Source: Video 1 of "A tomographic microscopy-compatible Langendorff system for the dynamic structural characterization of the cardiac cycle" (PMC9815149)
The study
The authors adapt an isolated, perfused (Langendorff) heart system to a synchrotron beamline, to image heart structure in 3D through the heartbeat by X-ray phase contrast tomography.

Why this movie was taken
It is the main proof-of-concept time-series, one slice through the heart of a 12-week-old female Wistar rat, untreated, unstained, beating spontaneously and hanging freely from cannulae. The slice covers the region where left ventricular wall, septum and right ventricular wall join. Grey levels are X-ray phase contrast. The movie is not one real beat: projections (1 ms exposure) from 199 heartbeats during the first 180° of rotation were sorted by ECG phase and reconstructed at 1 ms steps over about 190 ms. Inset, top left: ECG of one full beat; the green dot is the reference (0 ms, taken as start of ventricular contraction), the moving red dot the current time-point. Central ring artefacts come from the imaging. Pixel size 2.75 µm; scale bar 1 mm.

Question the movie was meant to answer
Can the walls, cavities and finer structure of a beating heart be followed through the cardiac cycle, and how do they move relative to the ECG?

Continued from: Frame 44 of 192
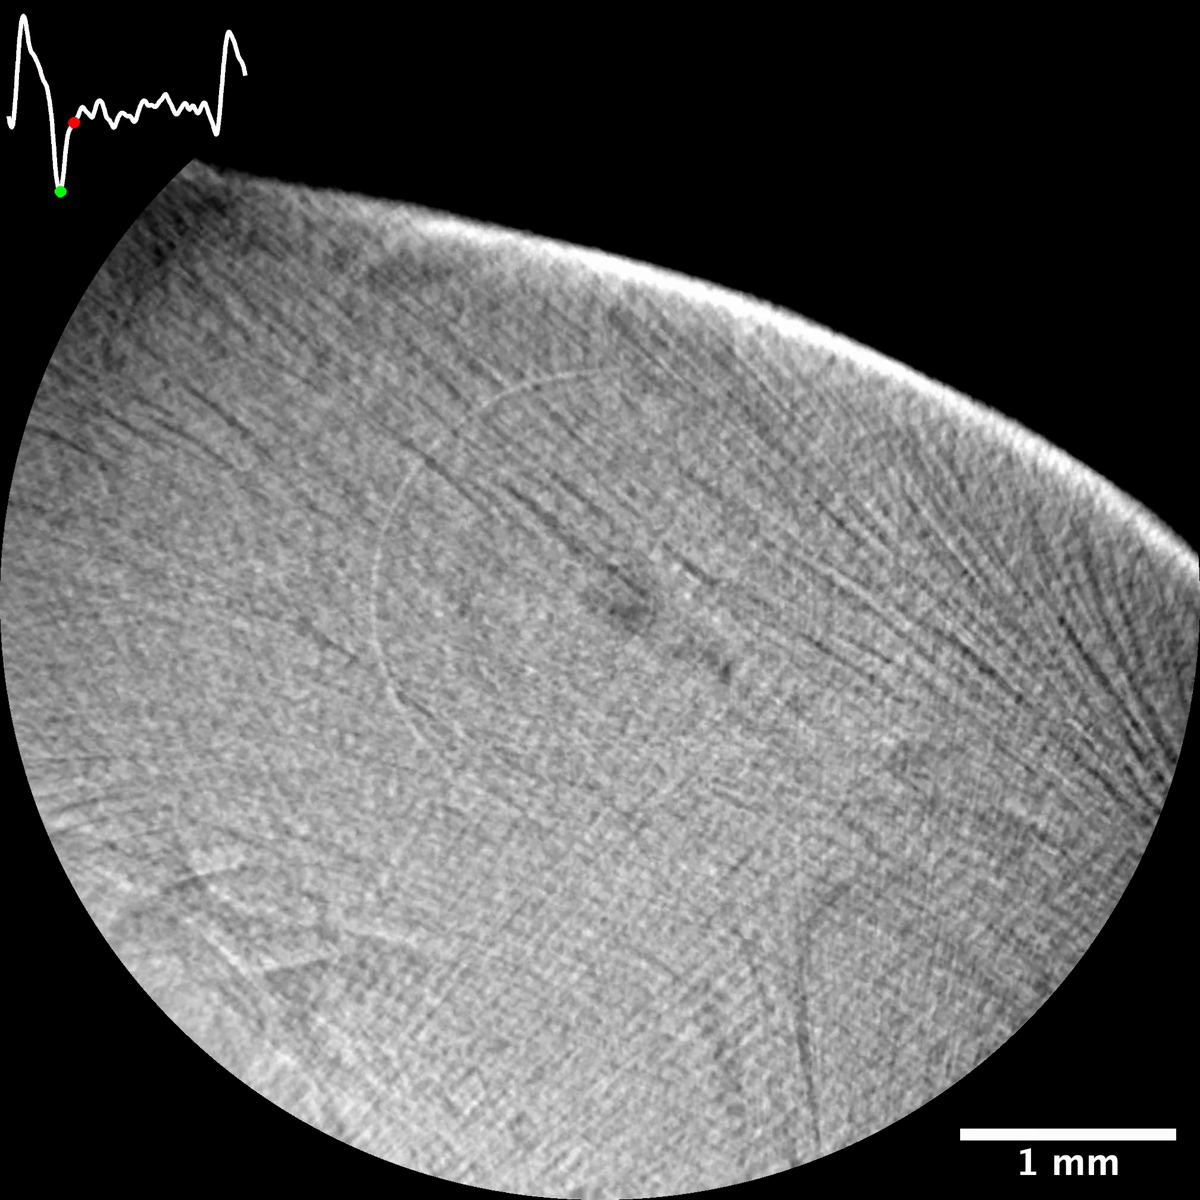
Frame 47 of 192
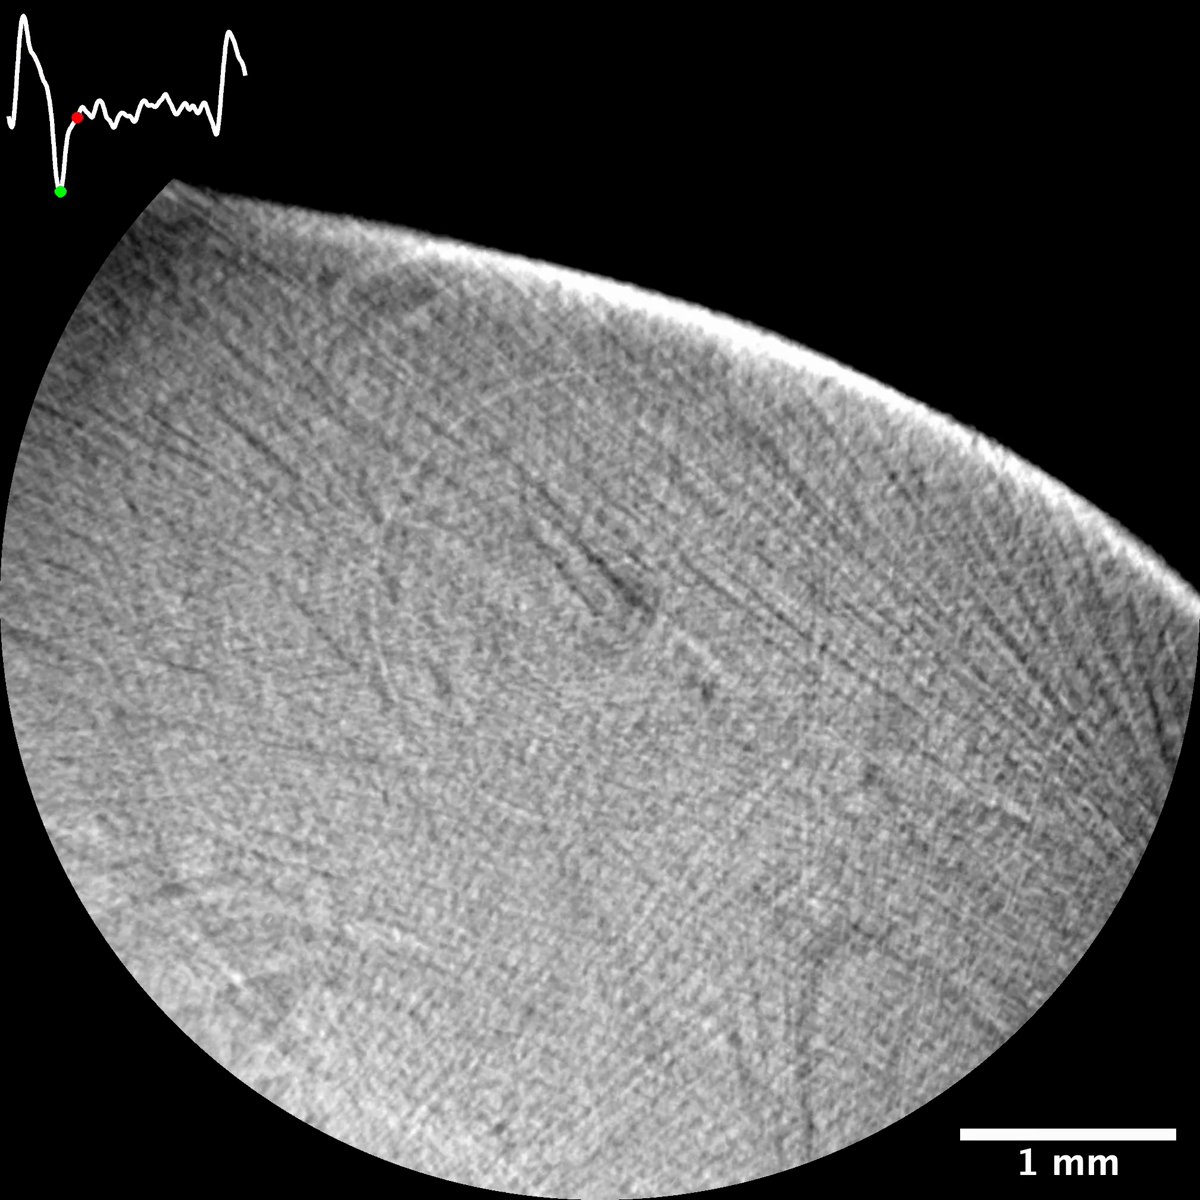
The ventricles are still contracting inward but have passed peak speed. As the ECG levels off, the epicardium advances about 0.13 mm over the right ventricle and 0.11 mm over the left, so the right side begins to pull slightly ahead only because the left slows sooner. The arched right ventricular bundle descends by about 0.1 mm while the cleft beside it barely shifts sideways, so myocytes here are probably still shortening along the wall or twisting it.

The left endocardial folds lose their sharp edges and partly dissolve. Facing trabeculae may be closing together, but the border is now too indistinct to measure, so wall thickening remains untested.

Cleavage planes beneath the right ventricular epicardium fade. Sheetlets could be packing closer, but motion blur is at least as likely, because tissue still moves tens of micrometres within each exposure. The superficial profile near the left ventricular epicardium regains its outline, so it is probably a coronary vessel passing obliquely through the plane.

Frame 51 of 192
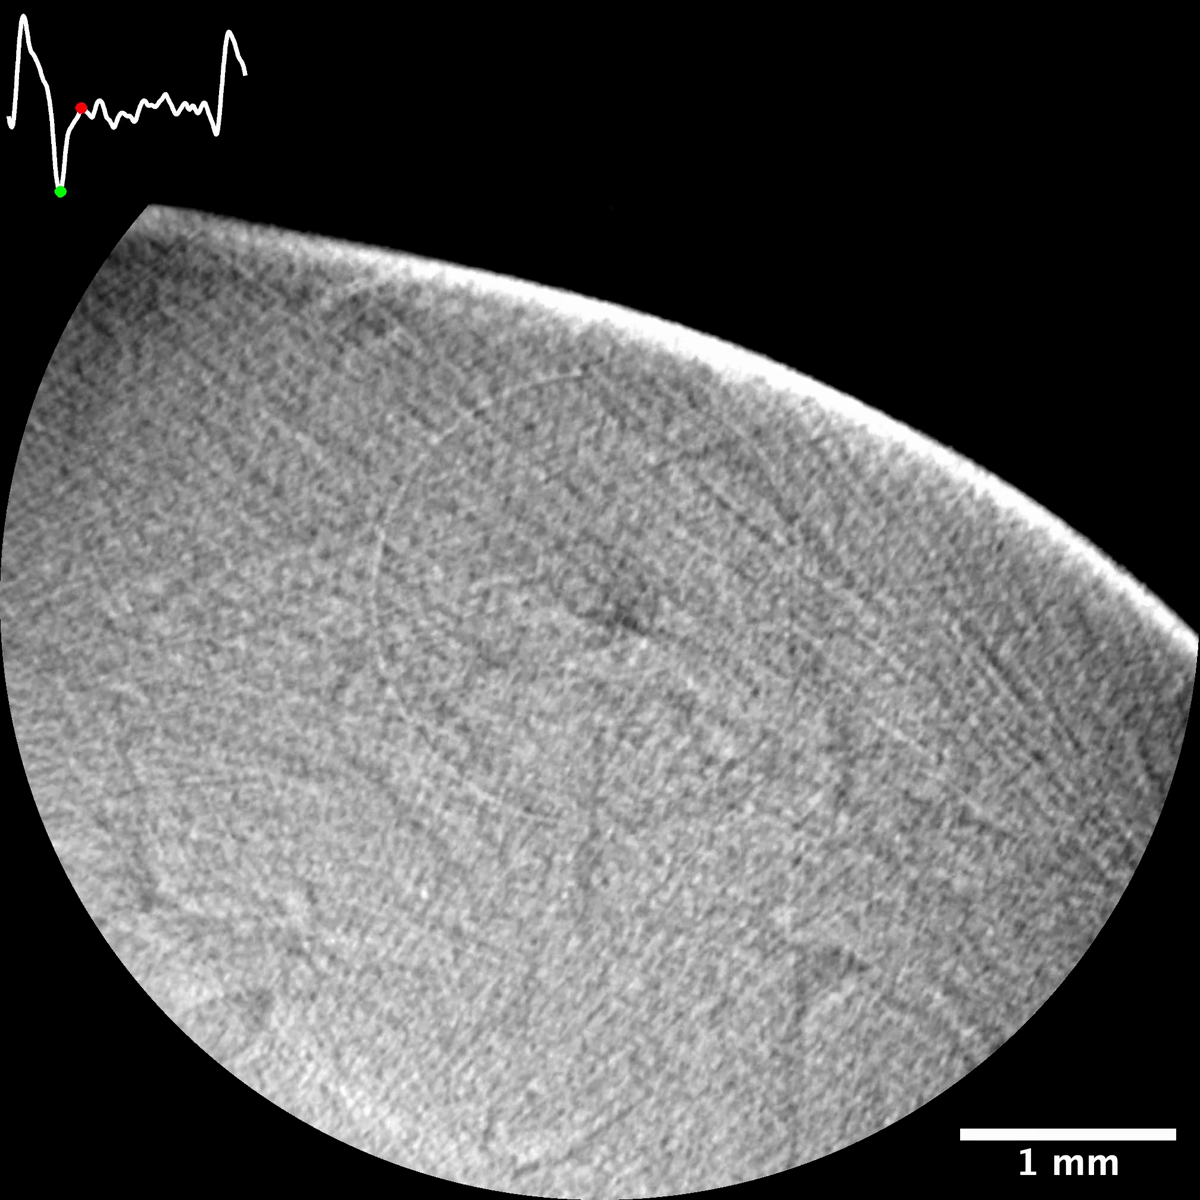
The ventricles are still contracting, and a right ventricular lead now becomes measurable as the motion slows. Over about 4 ms, as the ECG settles near baseline, the epicardium moves inward by about 0.13 mm on the right and 0.10 mm on the left, and by the end the left side is slowing more. Left ventricular shortening may be approaching its limit first, although wall slope and sliding along the heart's axis could also separate the two sides.

The arched right ventricular bundle descends less than the epicardium above it, and the left endocardial folds stay faint with no clear advance, so this slice still shows no measurable wall thickening.

Cleavage planes vanish progressively across the left ventricular wall, and the right ventricular fan reduces to a few steep oblique lines. Because they fade as the wall slows, the in-plane motion blur suggested earlier becomes a weaker explanation. Shortening myocytes may be pressing sheetlets together, but through-plane motion or beat-to-beat variation could equally erase them. The superficial, probably coronary, profile travels inward with the epicardium, losing definition.

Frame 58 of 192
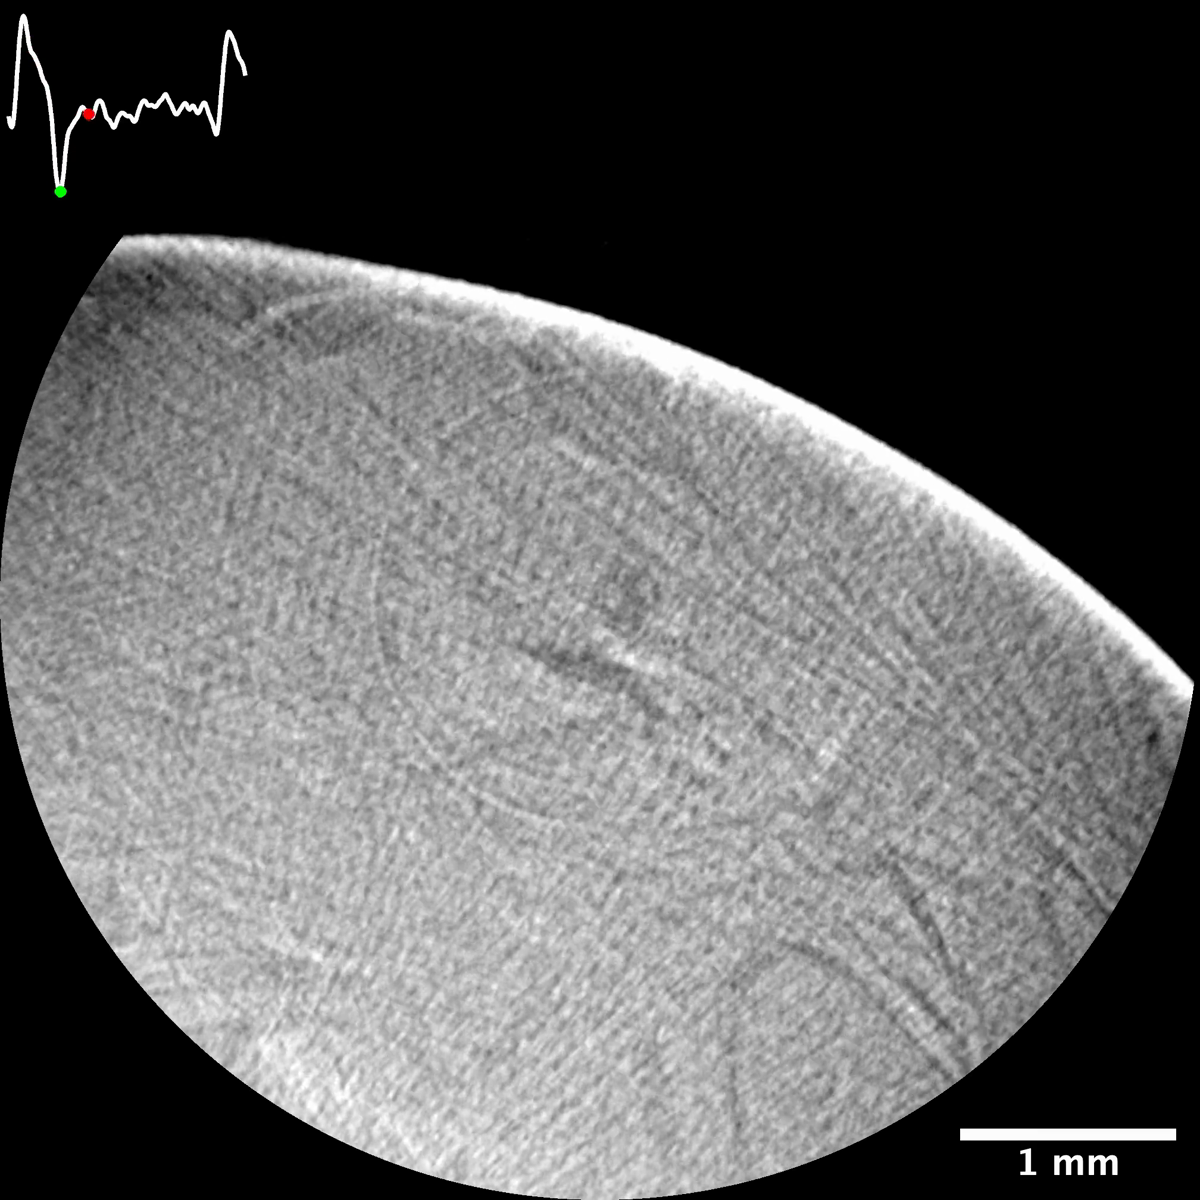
The ventricles are still shortening, but the inward pull is easing as the ECG runs along its low, uneven baseline, roughly 25 ms after the reference. The right ventricular epicardium advances by about 0.15 mm over 7 ms, fastest at first, then slower. The wall may be nearing its shortest state, although the motion has not stopped.

As it slows, the arched right ventricular bundle and the dark branching clefts beside it sharpen. The right ventricular cavity is therefore probably not obliterated at this level, perhaps because new clefts have entered the plane. The left endocardial folds fade further, which fits facing trabeculae closing together but cannot prove it.

Cleavage planes reappear beneath the right ventricular epicardium as long lines converging toward the septal insertion. Their return during ongoing contraction argues against my earlier suggestion of sustained sheetlet compression; changing tissue plane or beat-to-beat variation fits better. A dark slit also emerges deep in the wall beside the ring-centre artefact, possibly an intramural vessel or cleavage plane, while the superficial, probably coronary, profile lengthens as if cut more obliquely.

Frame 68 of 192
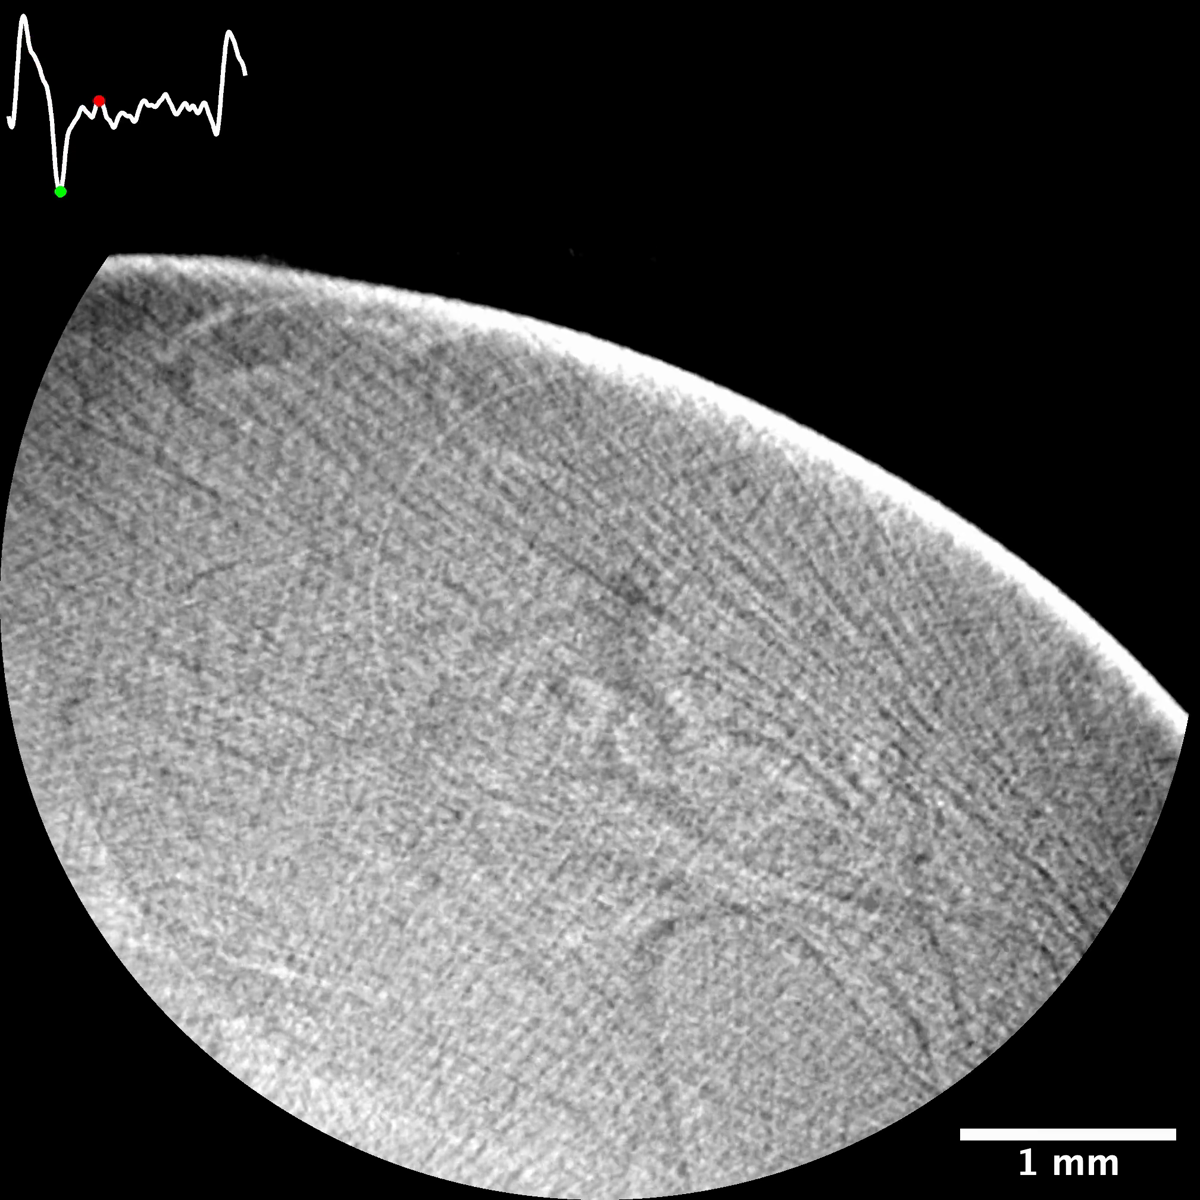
The ventricles are close to their shortest, but they now seem to turn more than they squeeze. About 35 ms after the reference, the epicardium has moved inward by only about 0.1 mm in 10 ms and is almost stationary in the last few. Meanwhile the superficial, probably coronary, profile and the arched right ventricular bundle both drift along the wall toward the left ventricle by roughly 0.3 mm. Shared tangential motion at two depths suggests twist, or swinging of the hanging heart, although oblique through-plane motion could mimic it.

The bundle's earlier descent has reversed: its crest approaches the epicardium and its profile widens. The bundle may be thickening as its myocytes shorten, or the plane may be cutting it lower.

Cleavage planes sharpen steadily into a dense fan beneath the right ventricular epicardium and as oblique lines across the left wall, so sheetlets remain separable late in contraction. Slower motion probably helps resolve them. The deep slit breaks up, perhaps through vessel compression or by leaving the plane.

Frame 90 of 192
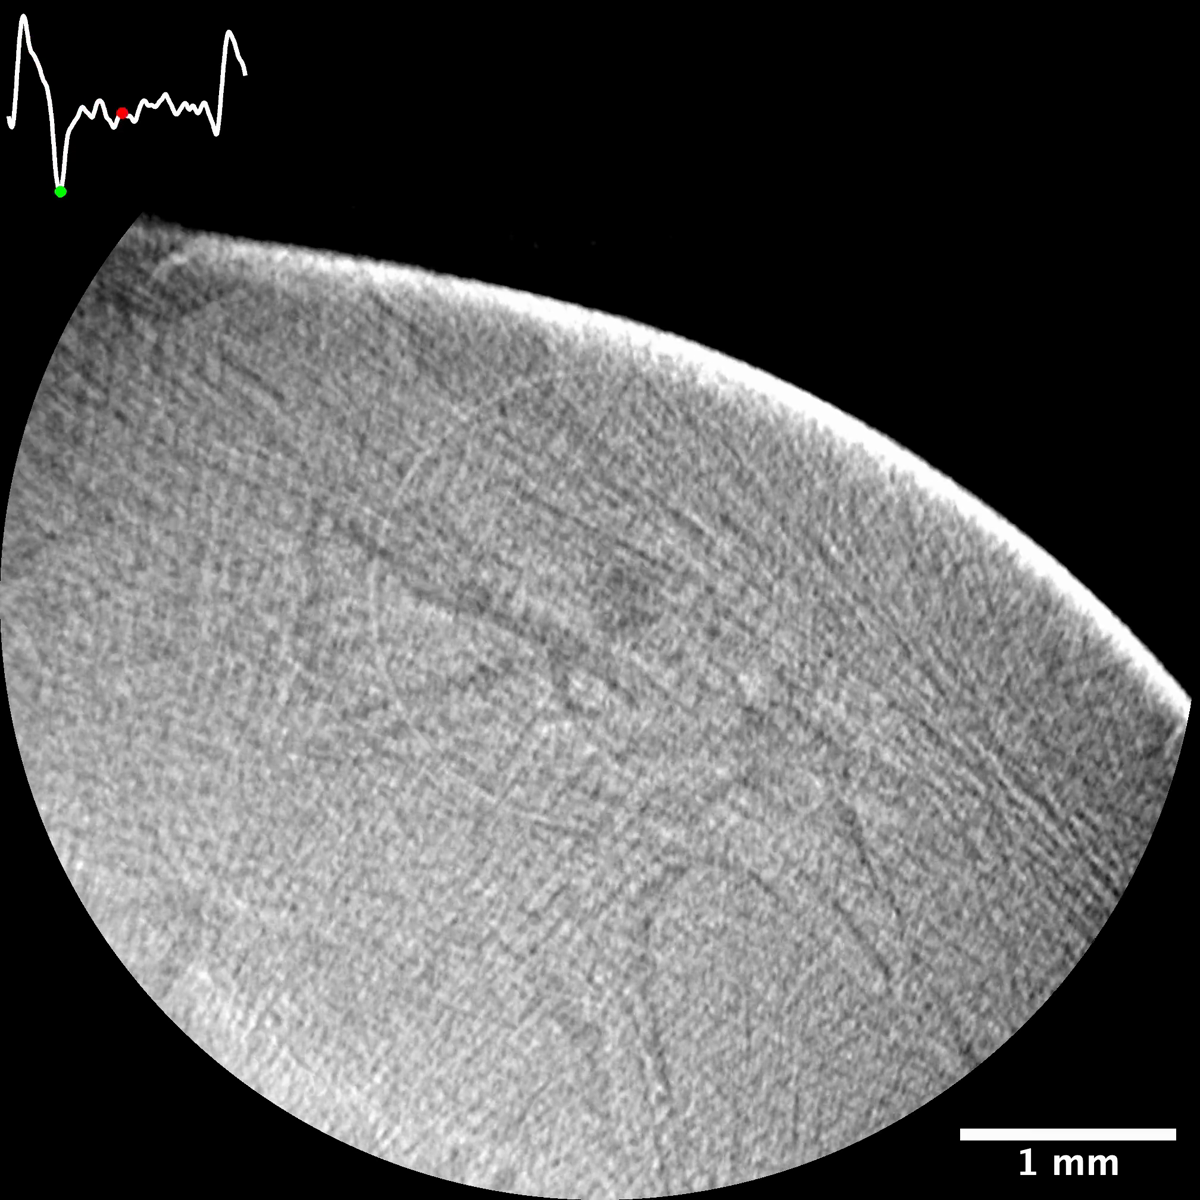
The ventricles pass their most inward position here, about 43 ms after the reference, and begin to expand outward. For about 8 ms the epicardium barely moves, having come in 1.2 mm over the left ventricle and 1.4 mm over the right since the start. Both sides then turn within 1 or 2 ms of each other, and by the end each has moved out by about 0.13 mm, at a speed that is levelling off near 15 µm per ms. Early relaxation is the likely cause, as myocytes resequester calcium and cross-bridges detach, though swinging or late wall thickening could also push this surface outward.

The right ventricular bundle rises by about 0.2 mm. The superficial, probably coronary, profile and the deeper muscle slide toward the left ventricle until a few milliseconds after the surface turns, then stop and just begin to go back. The turning therefore ends close to peak contraction, with little sign of untwisting yet.

Subepicardial cleavage planes are sharpest during the pause and fade as outward motion speeds up, which restores motion blur as a partial explanation. Branching dark lines emerge in the deep wall, possibly vessels or cleavage planes reopening or entering the slice.

